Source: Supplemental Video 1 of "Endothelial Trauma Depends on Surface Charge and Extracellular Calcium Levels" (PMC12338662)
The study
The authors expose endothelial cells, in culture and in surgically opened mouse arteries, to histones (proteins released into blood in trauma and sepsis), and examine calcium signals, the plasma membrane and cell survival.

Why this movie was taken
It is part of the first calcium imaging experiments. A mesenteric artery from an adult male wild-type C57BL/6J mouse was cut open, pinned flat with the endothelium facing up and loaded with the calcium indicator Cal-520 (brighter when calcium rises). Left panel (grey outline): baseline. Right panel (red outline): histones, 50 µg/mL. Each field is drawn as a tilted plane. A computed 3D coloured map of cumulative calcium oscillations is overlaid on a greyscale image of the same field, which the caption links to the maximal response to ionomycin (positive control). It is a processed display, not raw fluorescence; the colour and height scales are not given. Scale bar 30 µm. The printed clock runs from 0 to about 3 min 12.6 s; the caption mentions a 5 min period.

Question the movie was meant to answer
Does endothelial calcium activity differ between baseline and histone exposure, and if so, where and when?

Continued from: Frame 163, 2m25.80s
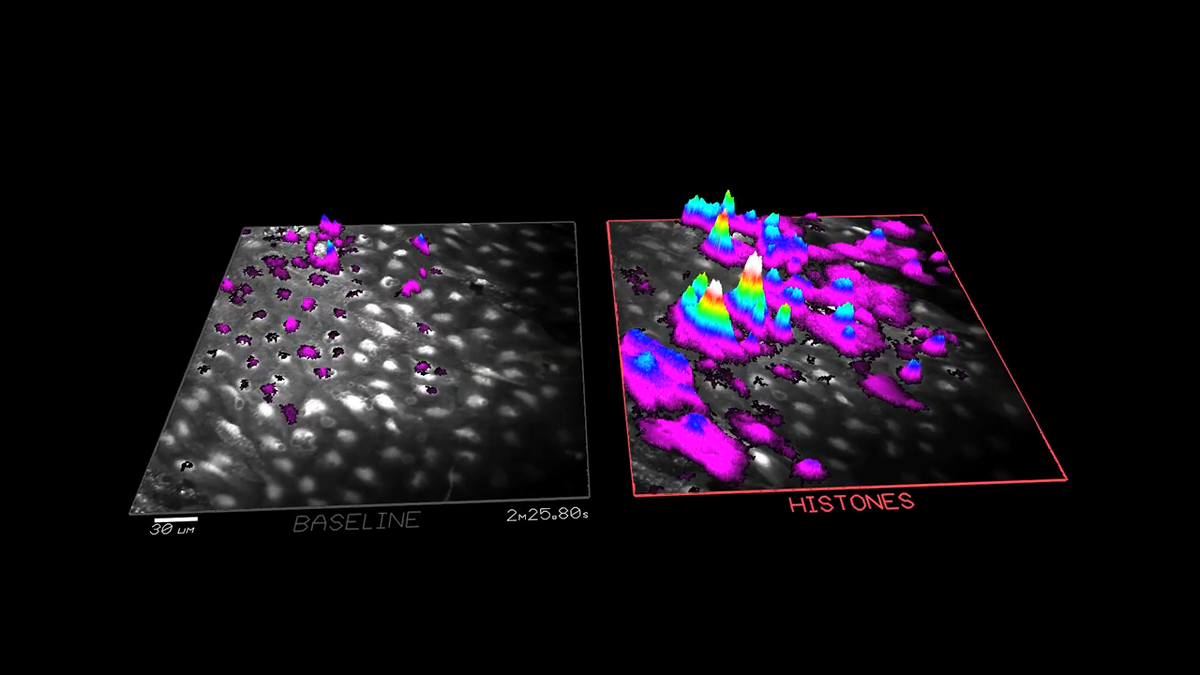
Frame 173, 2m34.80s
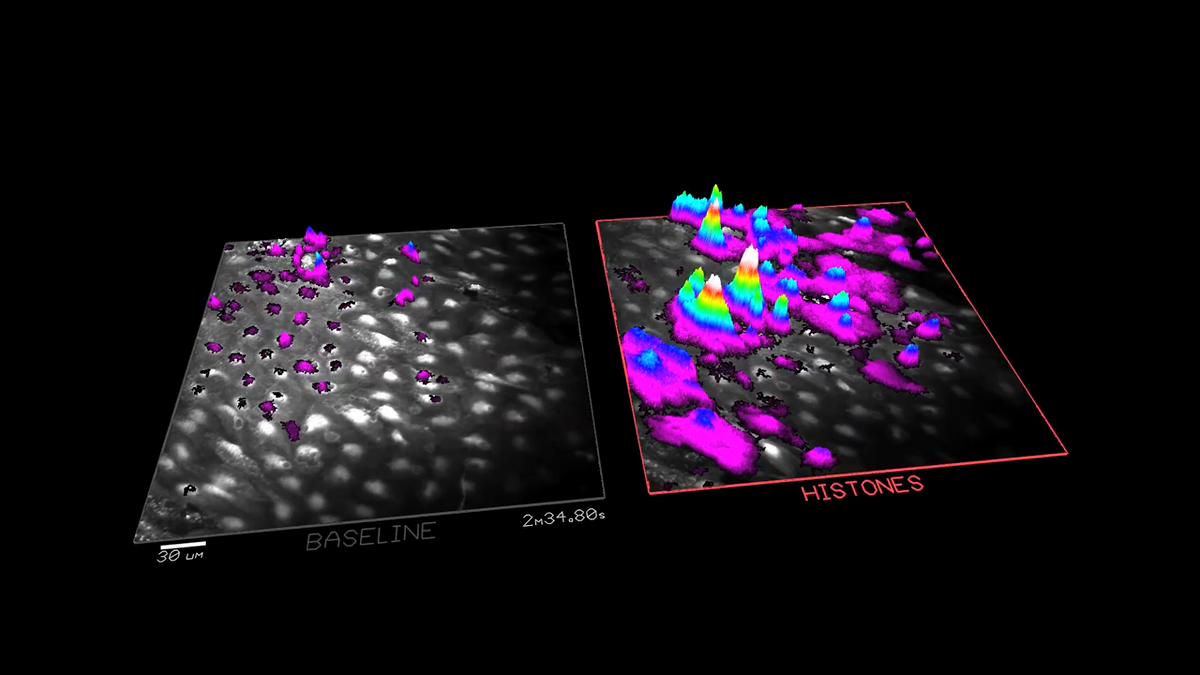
Under histones, calcium activity in the endothelium moves to the far edge while the crescent is between rises. The tall far-edge hot spot climbs from about 147 to 153 s and reaches the top map level, until now held only by the crescent peaks. It had gained little since its rise at about 109-113 s, so another brief release after refilling is likely. Its slow drift in between suggests smaller pulses or some continuing entry as well. The rise recruits no neighbours.

Both crescent peaks keep their levels, but they have been quiet for only about 15 s, within their usual gaps. The sites are out of step rather than silent together, so their pauses do not show that the drive for calcium release is weakening. Baseline cells are quiet, with at most one faint new site.

Quiet cells elsewhere need not have recovered. Calcium could have settled at a steady high level through a lasting membrane leak, or damaged cells could have lost dye, and this map of accumulated oscillations would look equally still in either case.

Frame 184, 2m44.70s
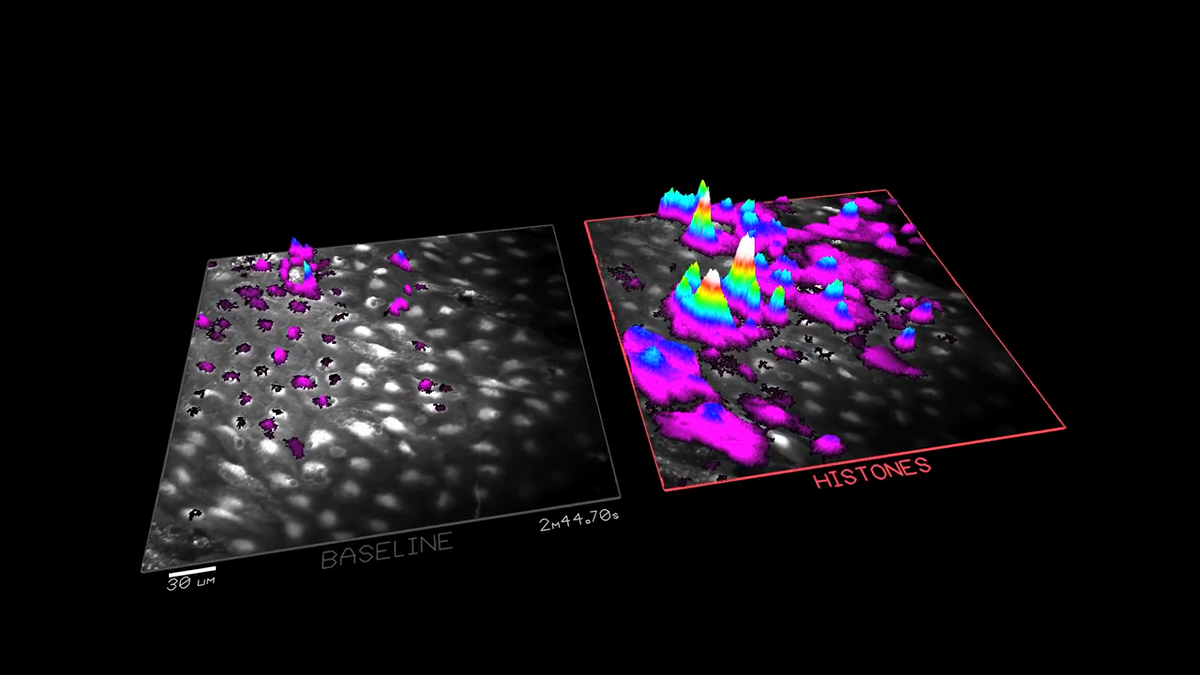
Under histones, the endothelium keeps adding calcium activity at separate, scattered sites. A focus in the far-edge band, which last stepped up near 120 s, rises again at about 158-161 s. The tallest crescent site, level since about 137 s, starts a new rise near 163 s and is still climbing at 164.7 s. That is about 29 s after its previous rise began, so its rhythm continues. The tall far-edge hot spot adds a small step at about the same time, while the other crescent hot spot holds its level about 25 s into a gap. No group widens or recruits neighbours, and baseline cells add nothing clear.

Continued cycling in the tallest site means that its stores still refill and release, and that neither desensitised receptors nor loss of free histone has stopped it. A rhythmic pattern also remains easier to explain by release and refilling than by one steady leak, although entry from outside may be needed to reload the stores.

The cells between the groups stay quiet, so longer exposure has not yet overcome the local differences in response.

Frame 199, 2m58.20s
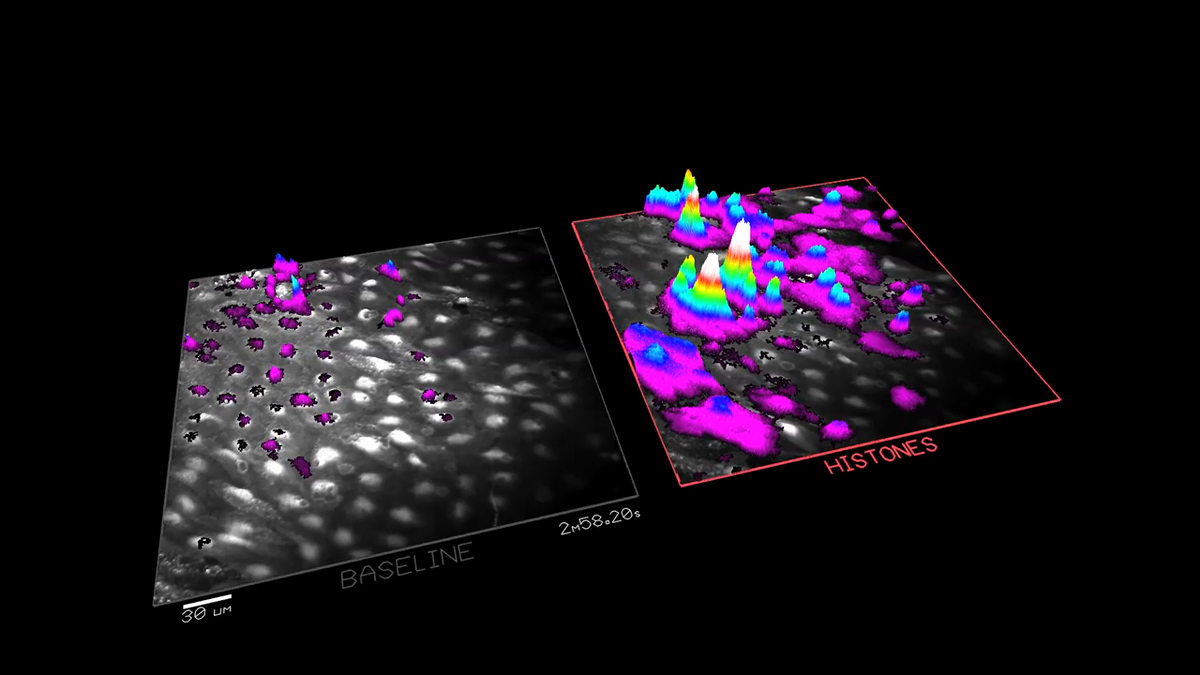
Under histones, the endothelium is active at several separate sites, led by the crescent hot spots. The tallest completes a large rise by about 170 s, the latest in a series spaced 24-30 s apart. The other starts near 170 s, 38 s after its last start, and is still climbing at 178 s. One begins as the other stops, but their earlier rises were not ordered this way, so a hand-over is unlikely. A second tall focus at the far edge also rises from about 170 to 175 s. In the central group, a small focus climbs from about 166 to 172 s and then nearly holds. These brief steps fit repeated calcium release, though short-lived membrane leaks could look the same.

A cell in a previously quiet part of the sheet first registers between about 167 and 169 s, gains strongly by 171 s and changes little after about 174 s. Its patch is about the size of one cell body and lies well away from any active group, with quiet cells all around. A relay from an active neighbour is therefore unlikely; a late, independent response to histones or a spontaneous event is more plausible, and no neighbour joins in.

Baseline cells add very little.

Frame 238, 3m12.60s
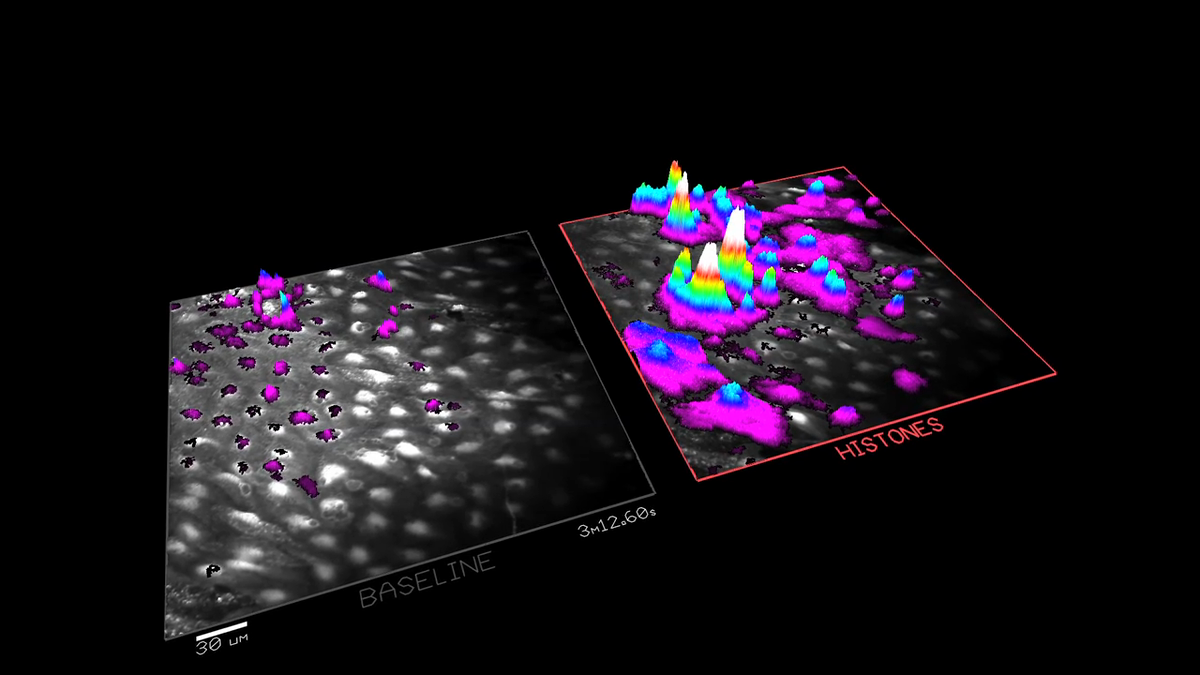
Under histones, an endothelial cell in the near-edge patch recruited around 90-97 s resumes calcium activity after roughly a minute and a half with little visible gain. Its focus, probably the site that began that spread, climbs between about 184 and 190 s, then nearly holds. The patch does not widen, so the cell fires without recruiting neighbours as it seemed to before. Renewed store release fits this brief step, though a short membrane leak remains possible. One crescent hot spot finishes its rise by about 181 s, the tallest stays level, and the tall far-edge peaks make smaller rises at about 182-187 s and near 190 s.

The clock stops at 192.6 s with the histone-exposed sheet still intermittently active. Across the recording, histones are associated with early, patchy multicellular spread, then cycles of activity at scattered foci; the two crescent foci kept periods of about 27 and 34 s. Active patches end up covering about 42% of the field, against about 4% at baseline, where cells now add almost nothing. That pattern favours repeated calcium signalling over one uniform leak, but does not identify its source or show whether these cells survive.

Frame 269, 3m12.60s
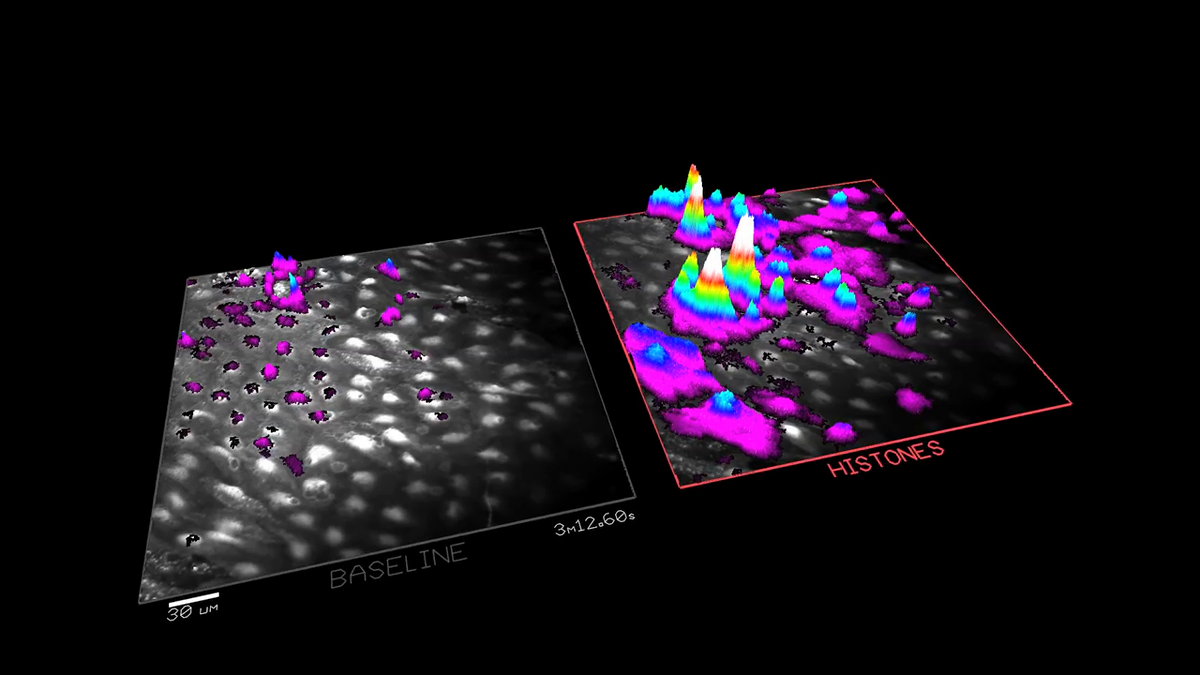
The endothelium shows no new calcium activity here because no new time is shown: the clock stays at 192.6 s while the finished map is turned to another angle. This stillness is not another pause, and tells us nothing about whether the histone-exposed cells kept firing, recovered or died.

The final map does show how activity was distributed. Under histones, tall, narrow peaks rise from broader, lower multicellular patches, so a few sites account for much of the strongest activity while many cells between groups add little. This probably reflects local differences in receptors, calcium stores, histone binding or membrane damage.

"Sparse" slightly understated baseline activity: a few dozen small patches, many about the size of a nucleus or cell body, cluster in one half of the field. They probably mark weak spontaneous activity in individual cells, though noise crossing the map's threshold could contribute. The clearer contrast is that baseline cells rarely form large groups or tall peaks.

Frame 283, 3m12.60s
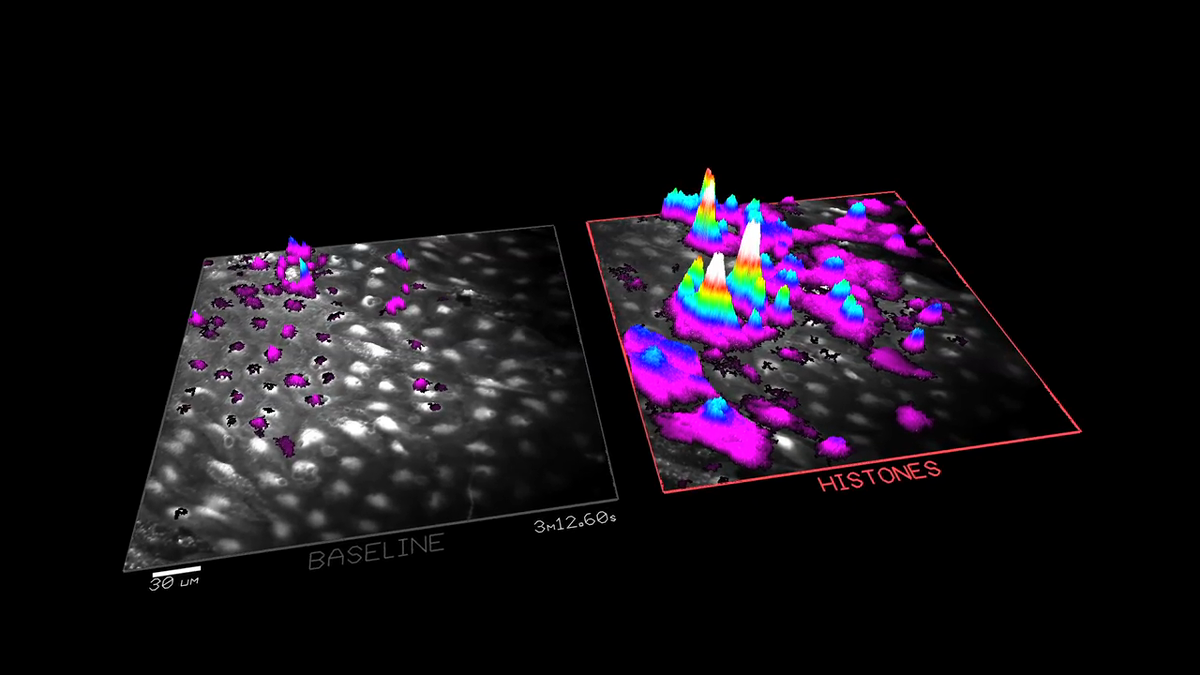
The endothelium again shows no new calcium activity, because the clock stays at 192.6 s and the finished map is only turned; no cell gains or loses signal.

The held maps do allow one comparison. Both panels show the same patch of artery, shifted by only about 13 µm. One half of the sheet holds nearly three quarters of the baseline activity by area and most of the tallest histone activity, and the one clear baseline cluster, low activity ringing a bright cell near the far edge, lies roughly where the far-edge histone group formed. Histones might therefore amplify cells that are already more excitable, for instance through fuller stores or more IP3 receptors. Site by site, however, the match is no better than chance: about 55% of the baseline-active area falls inside histone-active cells, against 46% of the rest, and the total area active under histones is split almost evenly between the two halves. Histone groups also form where baseline was nearly silent, and better dye loading or focus could make activity easier to detect in one half in both conditions. Neither map separates store release from membrane leak.

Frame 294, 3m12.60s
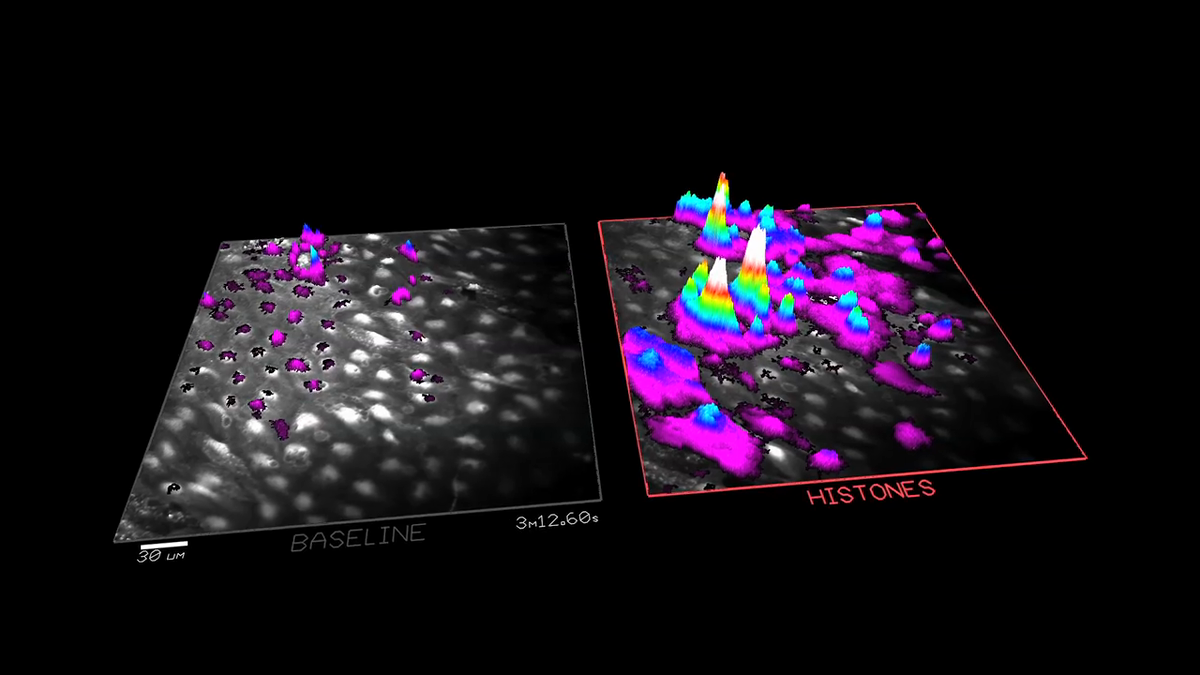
The endothelium gives no new evidence of activity: the clock is still held at 192.6 s, and every patch and peak keeps its level while the finished map turns.

The held histone map does separate two forms of response. The two near-edge groups are mostly broad, low plateaus with one modest focus each, as expected if a wave passes once through several cells and engages them about equally. The crescent's tall peaks instead slope down through intermediate levels over roughly a cell's width before reaching a low rim. That fits repeated calcium release strongest at one site and weaker in the rest of the cell or its immediate neighbours. Light scattered from a very bright cell, or smoothing of the map, could produce the same slope. Neither shape identifies the calcium source or shows whether these cells survive.

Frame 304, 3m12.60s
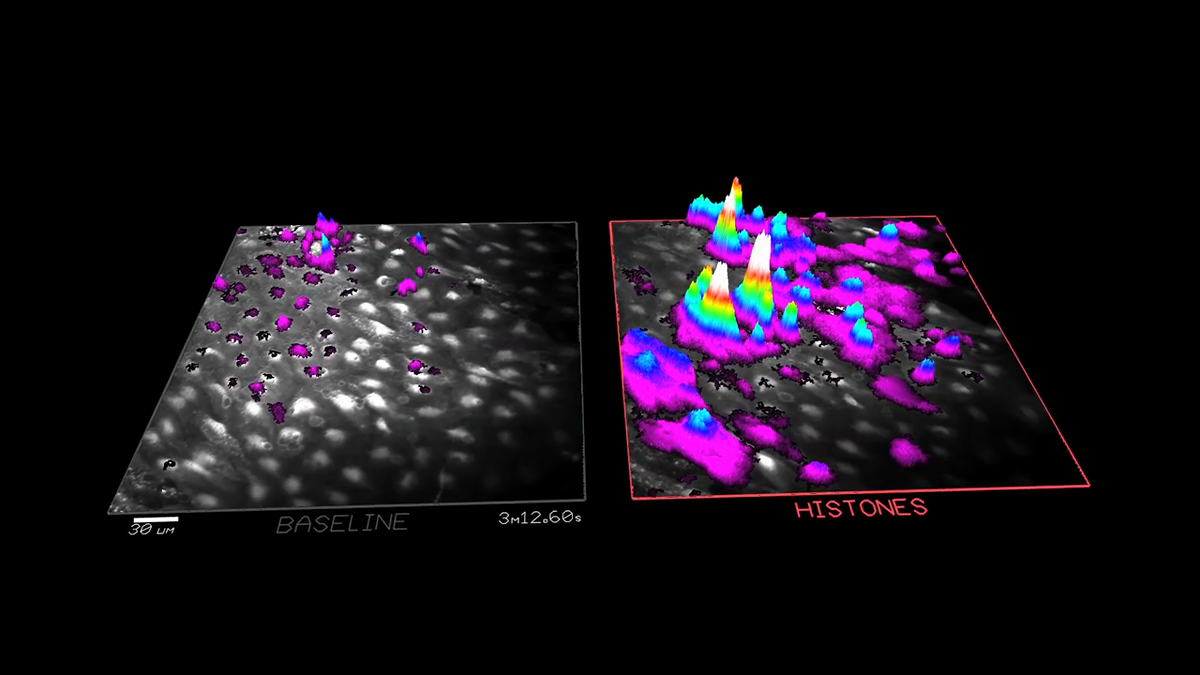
The endothelium again gives no new evidence of activity: the clock stays at 192.6 s and every patch and peak keeps its level while the finished map turns.

The held maps show a large difference between conditions, but they do not show on their own that histones caused all of it. In other preparations, shear from a solution change can trigger endothelial calcium waves, and repeated imaging can stress dye-loaded cells. If the same patch was recorded at baseline first, either could have contributed. A brief mechanical stimulus would explain the early multicellular spread more easily than the restarts up to about 190 s. Those restarts do not prove that histones kept acting, however, because in another artery from this study a few baseline sites also rose in separate steps. What that artery did not show, even with histones added, was broad spread: in the presence of Gd3+, which blocks many calcium-permeable channels, activity stayed in small patches over about a tenth of the field. This suggests that the spread needs calcium entry, but Gd3+ also blocks stretch-activated channels, so it does not rule out a mechanical trigger. A vehicle-only recording would help. Cell survival remains unknown.

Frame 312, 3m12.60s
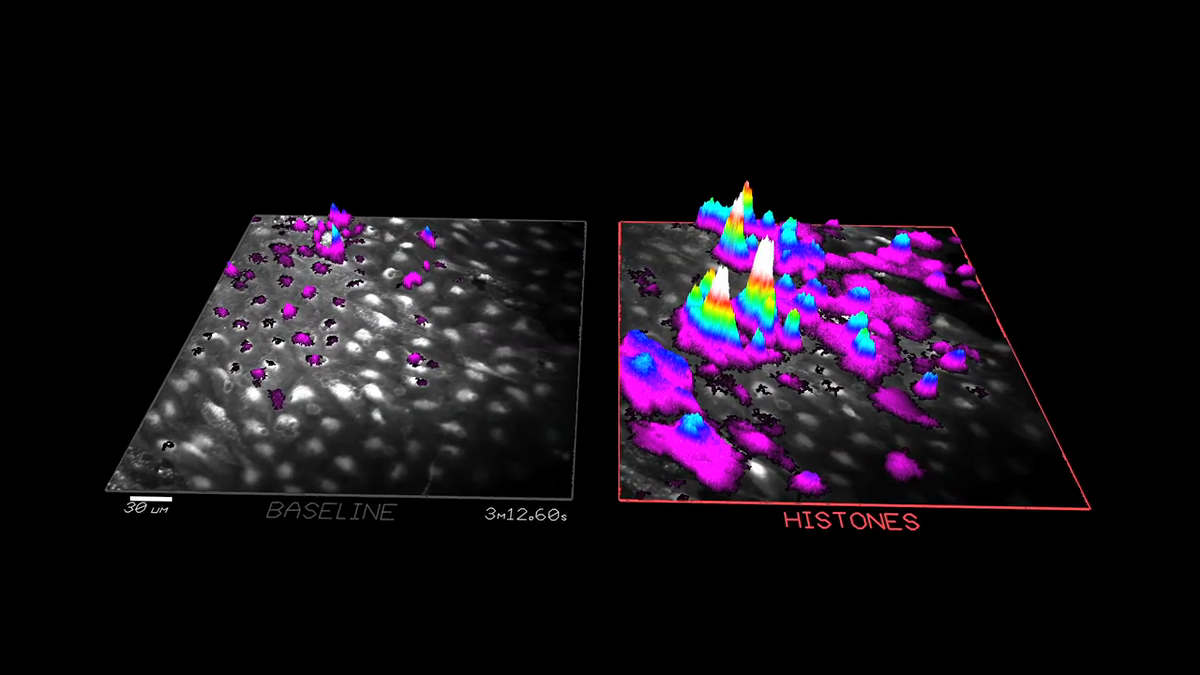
The endothelium gives no new evidence of activity: the clock is still held at 192.6 s, and every patch and peak keeps its level as the finished map turns.

The held maps also suggest that calcium activity engages more of each cell under histones. Most baseline patches are no larger than a nucleus or cell body, whereas the isolated spindle-shaped histone patch tapers like a whole elongated cell. A release that propagates through the cytoplasm could fill that cell yet fail to recruit its neighbours, perhaps because too little IP3 or calcium crosses the gap junctions. Calcium entry over the whole cell membrane, through channels or a leak, would also fill it. The baseline patches may look small only because weak signals cross the map's threshold where the cell is thickest. Calcium source and cell survival remain unresolved.

